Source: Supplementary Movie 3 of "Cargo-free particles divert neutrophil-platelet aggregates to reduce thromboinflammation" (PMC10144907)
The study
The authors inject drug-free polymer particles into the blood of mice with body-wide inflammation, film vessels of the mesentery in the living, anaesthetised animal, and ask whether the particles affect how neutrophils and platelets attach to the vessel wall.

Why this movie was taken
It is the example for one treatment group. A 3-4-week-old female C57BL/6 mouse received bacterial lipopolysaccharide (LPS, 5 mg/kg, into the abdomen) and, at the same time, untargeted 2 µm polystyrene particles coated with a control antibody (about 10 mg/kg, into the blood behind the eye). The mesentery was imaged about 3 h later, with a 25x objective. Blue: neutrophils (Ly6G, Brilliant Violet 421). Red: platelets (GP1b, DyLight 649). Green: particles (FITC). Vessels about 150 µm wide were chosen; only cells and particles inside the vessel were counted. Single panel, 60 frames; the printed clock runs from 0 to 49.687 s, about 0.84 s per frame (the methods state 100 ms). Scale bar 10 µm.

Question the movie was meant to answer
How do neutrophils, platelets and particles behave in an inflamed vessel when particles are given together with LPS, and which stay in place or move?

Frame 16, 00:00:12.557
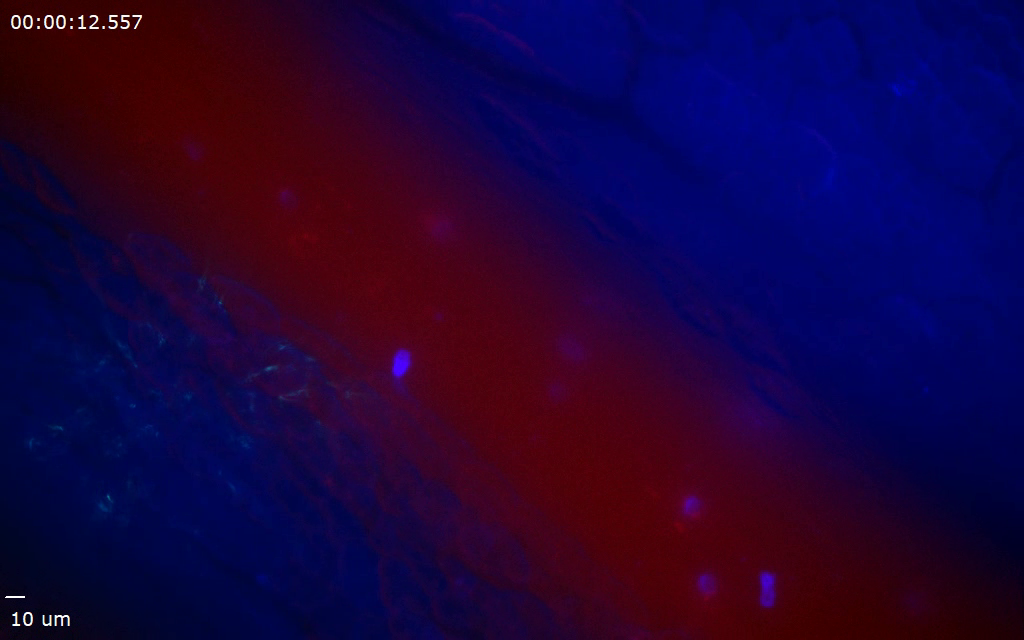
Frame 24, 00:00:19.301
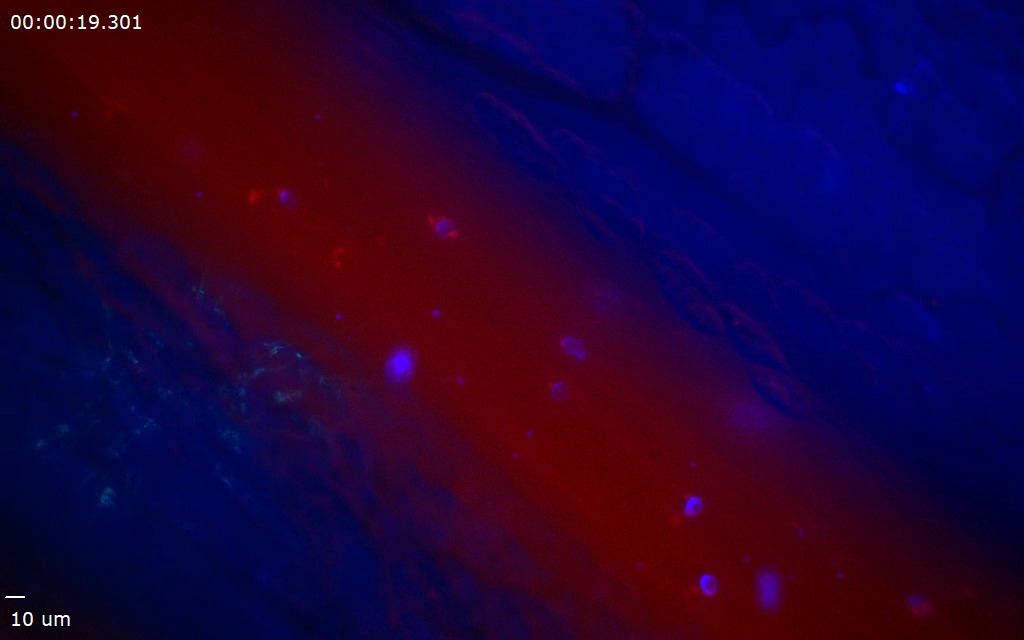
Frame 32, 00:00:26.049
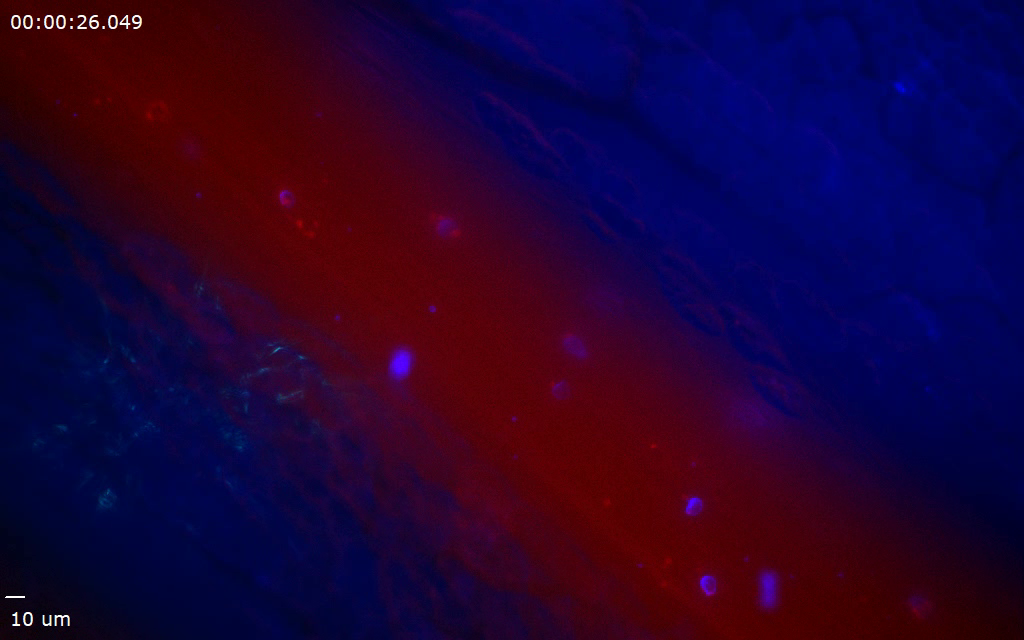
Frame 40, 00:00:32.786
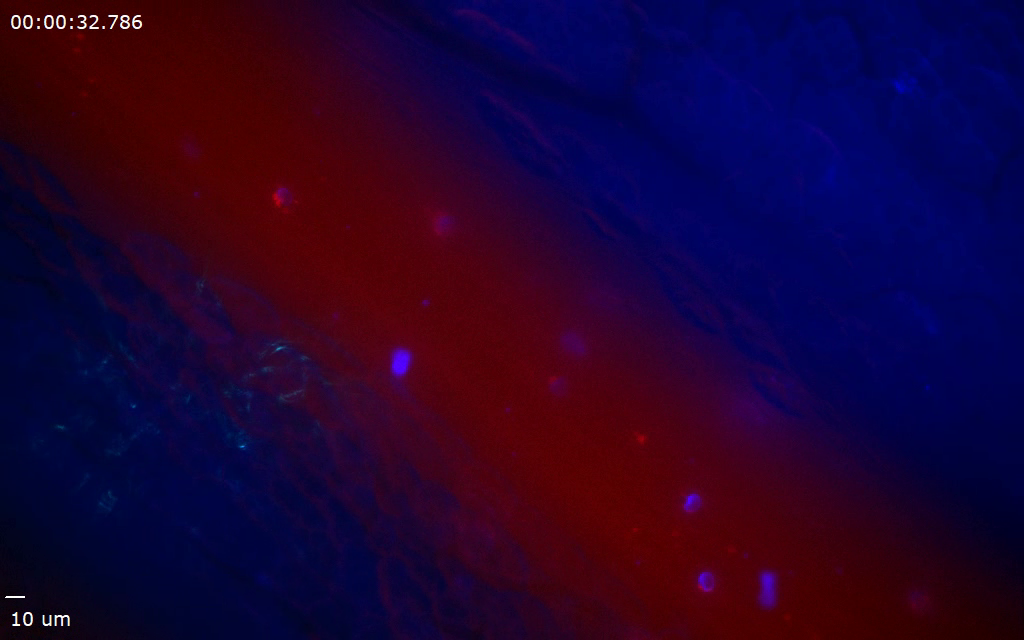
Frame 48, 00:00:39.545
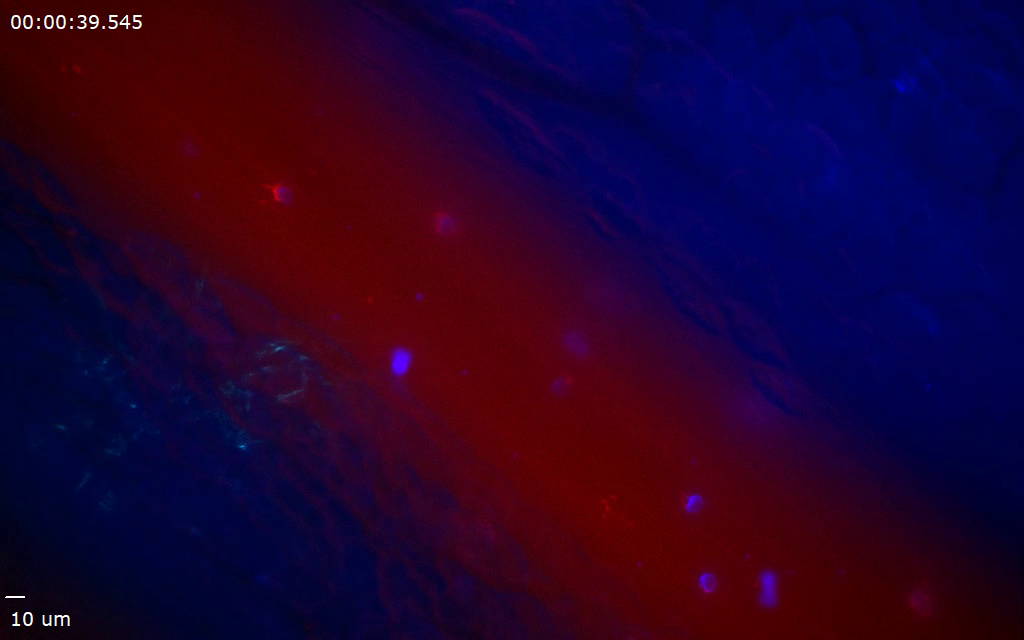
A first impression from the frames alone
The same neutrophil lets one platelet group pass, gains GP1b signal, then catches the next group from nearly the same lane. The frames show two GP1b-positive groups following nearly the same path, about 13 s apart. The first brushes the neutrophil at frames 21-24 and continues. By frame 26 the neutrophil carries a GP1b spot that persists to about frame 32. The second group reaches it by about frame 40 and stays for many frames. Other work shows that bound platelets can recruit further platelets and that P-selectin-PSGL-1 contact activates neutrophils. My inference is that the first contacts may prime the cell, so capture depends on its history. The simpler alternative is that the second group passed a few micrometres closer. This is one cell and one sequence.

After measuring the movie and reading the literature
Second platelet group held, but on nearer path
At one stuck neutrophil in an inflamed mouse vessel, one slow platelet group passed and a second, about 13 s later, was held for a while, but the second came along a nearer path and the cell already carried platelet signal before the first closest pass, so this one sequence does not show that the first pass primed the cell.

Platelets in inflamed veins often stick to neutrophils that are themselves stuck to the wall. The first reader suggested that one such cell was changed by contact: it let a platelet group pass, gained platelet signal, then caught the next group from nearly the same lane.

What cannot be shown comes first. The idea needs many passes matched for distance and depth, and blockade of P-selectin, PSGL-1 or Mac-1. Blockade and depth are not available. I ran a census of 23 approaches in this and four other movies. It supports neither distance (signal gain in 2 of 11 near and 4 of 12 far approaches, p = 0.20) nor prior platelet signal (4 of 12 against 2 of 11, p = 0.35). It is also imperfect: it scores group 1 as a gain because another platelet arrived soon after. I therefore claim nothing beyond 1 cell and 2 groups.

In that one case the order of events is real. Group 1 creeps past at frames 20-23 and leaves. Group 2 arrives at frames 33-39, and platelet signal on the cell rises from about 2,000-2,600 to 7,281 by frame 42. A spot appears on the upstream side between frames 24 and 25 without a change in sharpness. Holding is partial: material trails off downstream at frames 48-55.

Two links fail. The lanes differ: 18-44 um upstream, group 1's near edge ran 8.4 um from the cell axis and group 2's 2.2 um, against a cell radius of 5.6 um. And the cell was not naive: a fainter spot sits on it from frame 4, and when the upstream spot appears group 1 is 12-23 um past and group 2 about 40 um away. A fast, unseen platelet probably brought it (inference).

So geometry is enough to explain this pair, about 60% likely, but causation is untested. A counter-example exists: group 1 crossed another, blurred neutrophil 2.3 um off axis and was not held; depth may explain that. Help from platelets already bound remains open at about 20%.

The general behaviour is known. PMC6828708 shows caught platelets moving to the downstream face of neutrophil-sized bumps and promoting later capture. The source paper shows what appears to be this vessel in Fig. 4b and plots averages in Figs 4, 6 and 7 and Supplementary Figs 4-6; none plots capture over time. Supplementary Figs 7 and 8 were not opened. What is left as new is one filmed example, not a principle.

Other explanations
1. Priming by contact with group 1. For: order of events in 1 cell. Against: GP1b predates the closest pass, the frame-25 spot is not seen to come from group 1, paths unmatched. Needs: P-selectin, PSGL-1 or Mac-1 blockade and many distance-matched passes; cannot be run here. 0.05.
2. Platelets already on the cell help hold group 2, whoever delivered them. For: the upstream spot lies on the side where group 2 arrives; PMC6828708 describes tethered platelets promoting capture. In the census 4 of 12 approaches with prior red at or above the median gained signal against 2 of 11 below, same direction but p = 0.35, and two of those gains are pieces of group 2. Against: path difference is an alternative in the only clear pair. 0.2.
3. Focus or another depth. For: red on a neighbouring cell follows focus; several census gains coincide with changes in blue brightness, ratio 0.61-3.13. Against: sharpness is constant at frames 24-25 and signal after frame 40 lasts across focus states. Depth could still explain why group 1 passed. 0.1.
4. Chance: capture is a low-probability event and one of two groups happened to stick. 0.05.
Separate question, what the groups are: arcs and a ring about a cell wide with no Ly6G excess inside could be platelets on a Ly6G-negative rolling leukocyte, or loose clumps; untested, no label.

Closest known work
Nearest: PMC6828708 (opened). Same: platelets collect at adherent neutrophils; on neutrophil-sized bumps they are caught, move to the downstream face, form GPIb-beta-positive tethers and promote capture of following platelets. Differs: thrombosis in cremaster venules and bumps in vitro, not a single neutrophil in LPS mesentery; platelets collected mainly downstream.
PMC10144907 (opened): source; platelets on adherent neutrophils, no dynamics.
PMC10906226 (opened): neutrophil-platelet aggregates form in situ and grow in lung vessels over minutes.
PMC5946029 (opened): platelet signal per adherent neutrophil over time in cremaster venules, population average.
PMC5116072 (opened): P-selectin/PSGL-1 then GPIb signalling between platelets and neutrophils in lung infection; a possible priming route.
Left as new: only one filmed example of a group being held and partly shed; no new principle. Dependence of capture on earlier contact was not found in print in these searches, and is not shown here.

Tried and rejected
Results against my reading: (1) census, distance: gain in 2 of 11 near, 4 of 12 far, p = 0.20, opposite to my expectation. (2) The census also favours prior signal slightly, 4 of 12 against 2 of 11, p = 0.35. (3) In the looser first census, 4 approaches in movie 8 at under 5 um continued past the blue object, and stops there had higher prior red than these four passes (8-23 against 4-7); small blue objects and lost tracks are mixed in. (4) Group 1 was not held by the dim neutrophil at x 191 despite a 2.3 um offset.
Limits of the census: it finds group 2 as a gain (2 of 2 track pieces), but also scores group 1 as a gain because of the separate frame-25 platelet, so gain is not the same as capture; approaches are not independent.
Other: first crop strip misplaced, redone; 'right neutrophil' numbers in a check used a wrong window and are unused; a check returned nothing. Focus as cause of the frame-25 spot rejected. Literature searches cover titles and abstracts only.

